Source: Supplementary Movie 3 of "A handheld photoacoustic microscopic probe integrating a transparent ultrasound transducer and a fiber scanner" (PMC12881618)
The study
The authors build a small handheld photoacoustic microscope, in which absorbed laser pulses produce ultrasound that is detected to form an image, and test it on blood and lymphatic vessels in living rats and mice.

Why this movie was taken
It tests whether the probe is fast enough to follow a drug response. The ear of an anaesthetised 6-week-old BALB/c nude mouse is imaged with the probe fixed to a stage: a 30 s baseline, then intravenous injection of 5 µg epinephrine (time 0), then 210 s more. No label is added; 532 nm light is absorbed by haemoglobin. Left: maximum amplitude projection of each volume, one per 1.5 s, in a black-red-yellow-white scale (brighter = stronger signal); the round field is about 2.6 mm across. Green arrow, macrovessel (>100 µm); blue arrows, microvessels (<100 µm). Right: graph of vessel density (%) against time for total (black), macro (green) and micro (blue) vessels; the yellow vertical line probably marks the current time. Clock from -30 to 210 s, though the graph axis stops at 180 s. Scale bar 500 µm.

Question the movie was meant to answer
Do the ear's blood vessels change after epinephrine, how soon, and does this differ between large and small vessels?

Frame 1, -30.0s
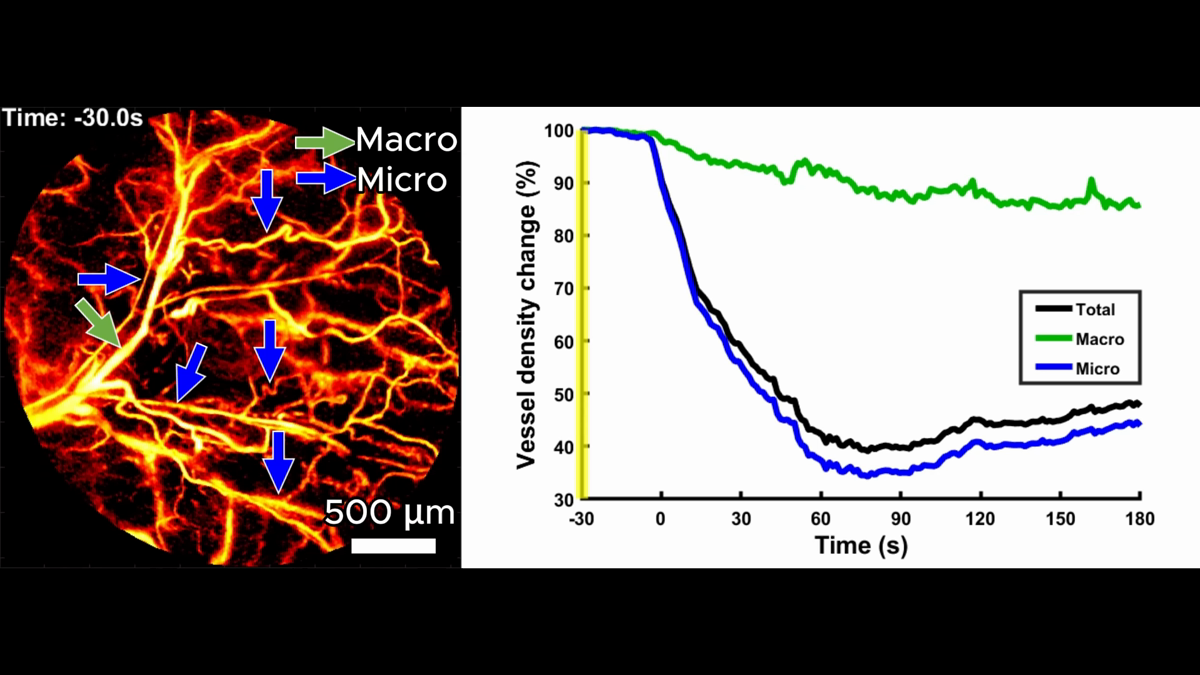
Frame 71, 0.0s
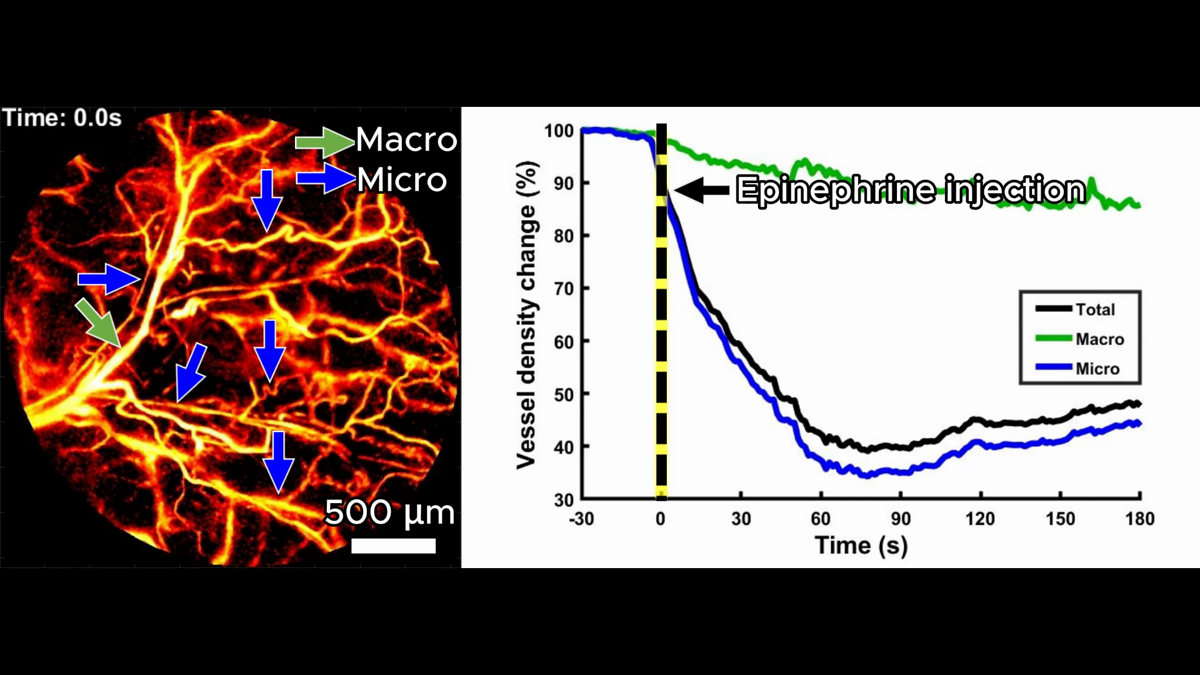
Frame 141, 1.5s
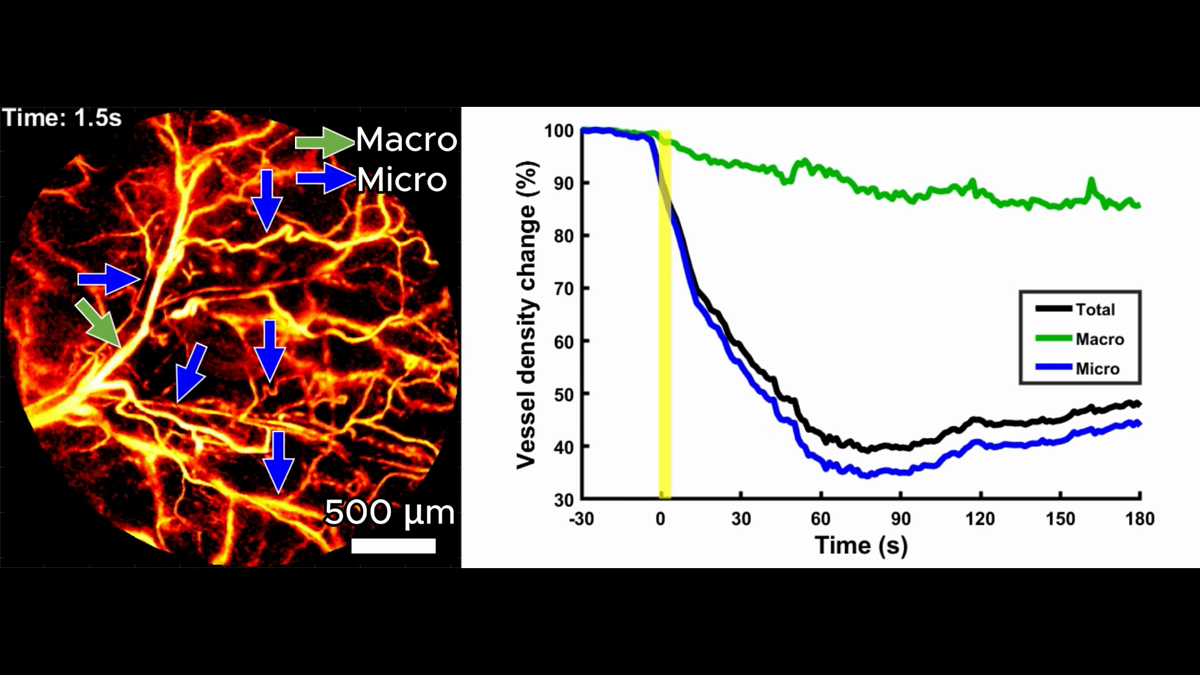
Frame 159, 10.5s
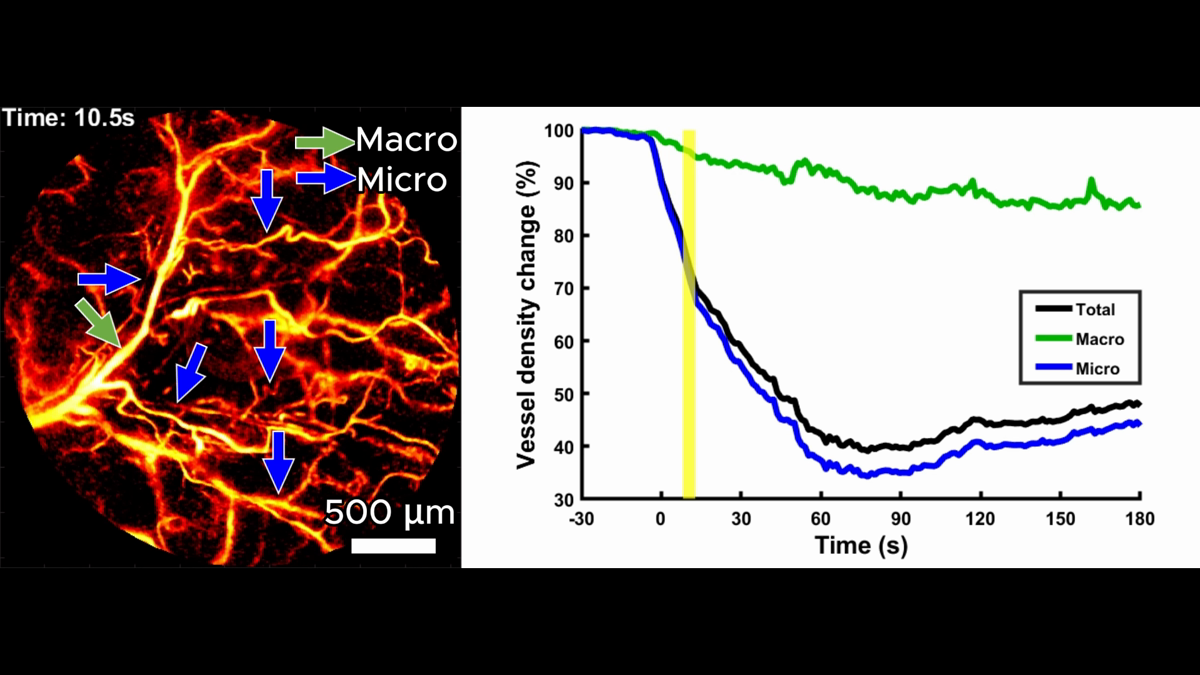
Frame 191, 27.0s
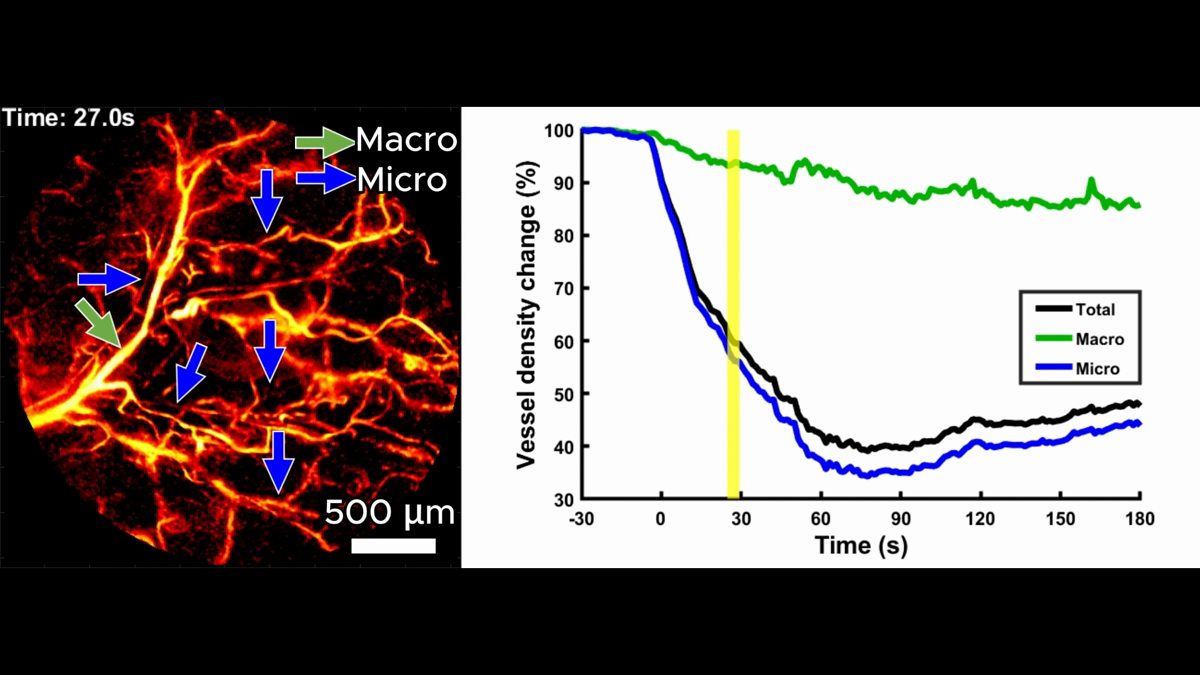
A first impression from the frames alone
Supply-type vessels lose blood about 3 s before the marked epinephrine injection. Seen: these vessels dim from the -3 s volume, and the micro trace bends down near -5 s, while the trunk and winding branches stay full. Because the images themselves change and only one vessel set is affected, trace smoothing alone is not enough to explain it. Known: intravenous drug needs seconds to pass the heart and lungs before it reaches ear muscle. Inference: either the mark is late, or a handling or needle reflex constricts the ear first and the drug response is added to it. If it is a reflex, the first phase would be neural and the later one hormonal.

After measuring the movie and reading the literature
Ear arteries dim just before marked injection
In the one mouse shown, four of four measured stretches of straight, artery-like ear vessel begin to fade 1.5-3 seconds before the marked injection; a late mark is the simplest but untested reason, and the graph's apparent 5-second lead is mostly a plotting error.

No injection log, saline run or sham handling exists for this movie, so the cause of the early change cannot be tested. What can be tested is whether it is there. In one mouse, 4 of 4 hand-drawn stretches of straight vessel (three vessels) leave baseline before the mark, three at -3 s and one at -1.5 s; 0 of 4 winding or vein-like lines do. By zero the straight lines have lost 11-16% of peak signal and some width. Dividing the whole field into tiles without regard to outcome, 20 of 202 fall in the last 3 s, against 5 or 6 in earlier windows. Of 37 tiles that later lose over a quarter of their signal, 25 have already begun. Calling these vessels arteries is inference from shape and response.

Some measurements go against a clean onset. The same vessel map is faintly present from -12 s, one fast segment was already low from -9 s, and a line on the trunk edge also sagged, although the trunk mask did not. Slow drift therefore contributes, and a 30 s baseline cannot rule out spontaneous vasomotion.

The graph should not be used as support. It appears to squeeze 240 s of data onto a 210 s axis: undoing this brings 3 of 4 macro peaks within about 1 s of brightness spikes in the trunk, including the one at 189 s that Fig. 5b also shows. The match is not perfect: one peak has no partner, the corrected minimum (92 s) still precedes my image minimum (108-110 s), and at one threshold a plain time shift fits as well. The bend drawn at -4.5 s belongs near -1 s; only a small fall before zero remains.

The simplest reading is that injection began a few seconds before its nominal mark. The early loss falls mostly in drug-sensitive vessels and flows into the main fall, which is already steep at 1.5-3 s. A reflex to handling predicts the same vessels, and the steeper slope after zero would suit it too, so it stays open. The lymphatic movie shows no comparable loss before its mark (2 of 126 tiles), but the procedure differs.

The paper does not report the lead. Its five-mouse density curve is flat to zero, which speaks against a general effect, although density hardly moves by zero in this mouse either. The result is a caution about the paper's 'within 1.5 s' timing in its example animal, not evidence for a neural phase.

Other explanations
1. Handling or needle reflex narrowing arteries first, drug second: about 18%. For: gentle then steep slope, same vessels. Against: no recovery between phases, anaesthetised animal; a review says most skin sympathetic neurones in anaesthetised cats were inhibited by noxious skin stimulation, while human pain onset raised skin sympathetic activity. No test available.
2. Spontaneous vasomotor drift that happened to precede injection: about 12%. For: weak same-map drift from -12 s, one fast segment already low, 5-6 of 202 tiles pass the rule in baseline windows. Against: a clear step to 20 of 202 in the last 3 s. A 30 s baseline cannot exclude it.
3. Focus, gain or motion in the images: about 3%. Against: shift 0.2 px or less, effect confined to some vessels, widths fall.
4. Error in the image clock itself: about 2%. Regular frame cadence, and two Fig. 5c panels (3.0, 4.5 s) match frames 143 and 146 by eye; the other two panels were inconclusive.
Graph bend only: axis compression accounts for most of its apparent lead, about 90%.

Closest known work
Nearest: PMC12881618 (source, opened), same experiment: selective rapid arteriolar loss AFTER injection. Left over: in its example movie 4 of 4 straight lines start before the mark, and the movie graph's time axis is compressed; both are corrections to timing, not new biology.
PMC7865712 (opened, passages): photoacoustic mouse ear with IV PBS control, little effect, but from 10 min to 10 h; cannot test a reflex lasting seconds.
PMC4927631 (opened, passages): review of sympathetic responses to noxious stimuli; bears on the reflex rival, direction variable, not mouse ear.
PMC9951467 (search abstract only, not opened): corticosteroid vasoconstriction, different drug.

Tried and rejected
Trace smoothing as main cause of the bend: not needed, not directly excluded. Pure time shift of the graph: fits as well at one of three thresholds (.4) but cannot align the late spikes. Motion: rejected. Matching Fig. 5c 'pre' and '1.5 s' panels to frames: inconclusive by eye; figure files not reachable from Python. Green spikes at 138-156 s in a check were legend contamination, redone in a check. Searches for IV arrival time and reflex latency: nothing directly usable. First-draft figure of 75-85% of loss after zero: wrong, corrected.

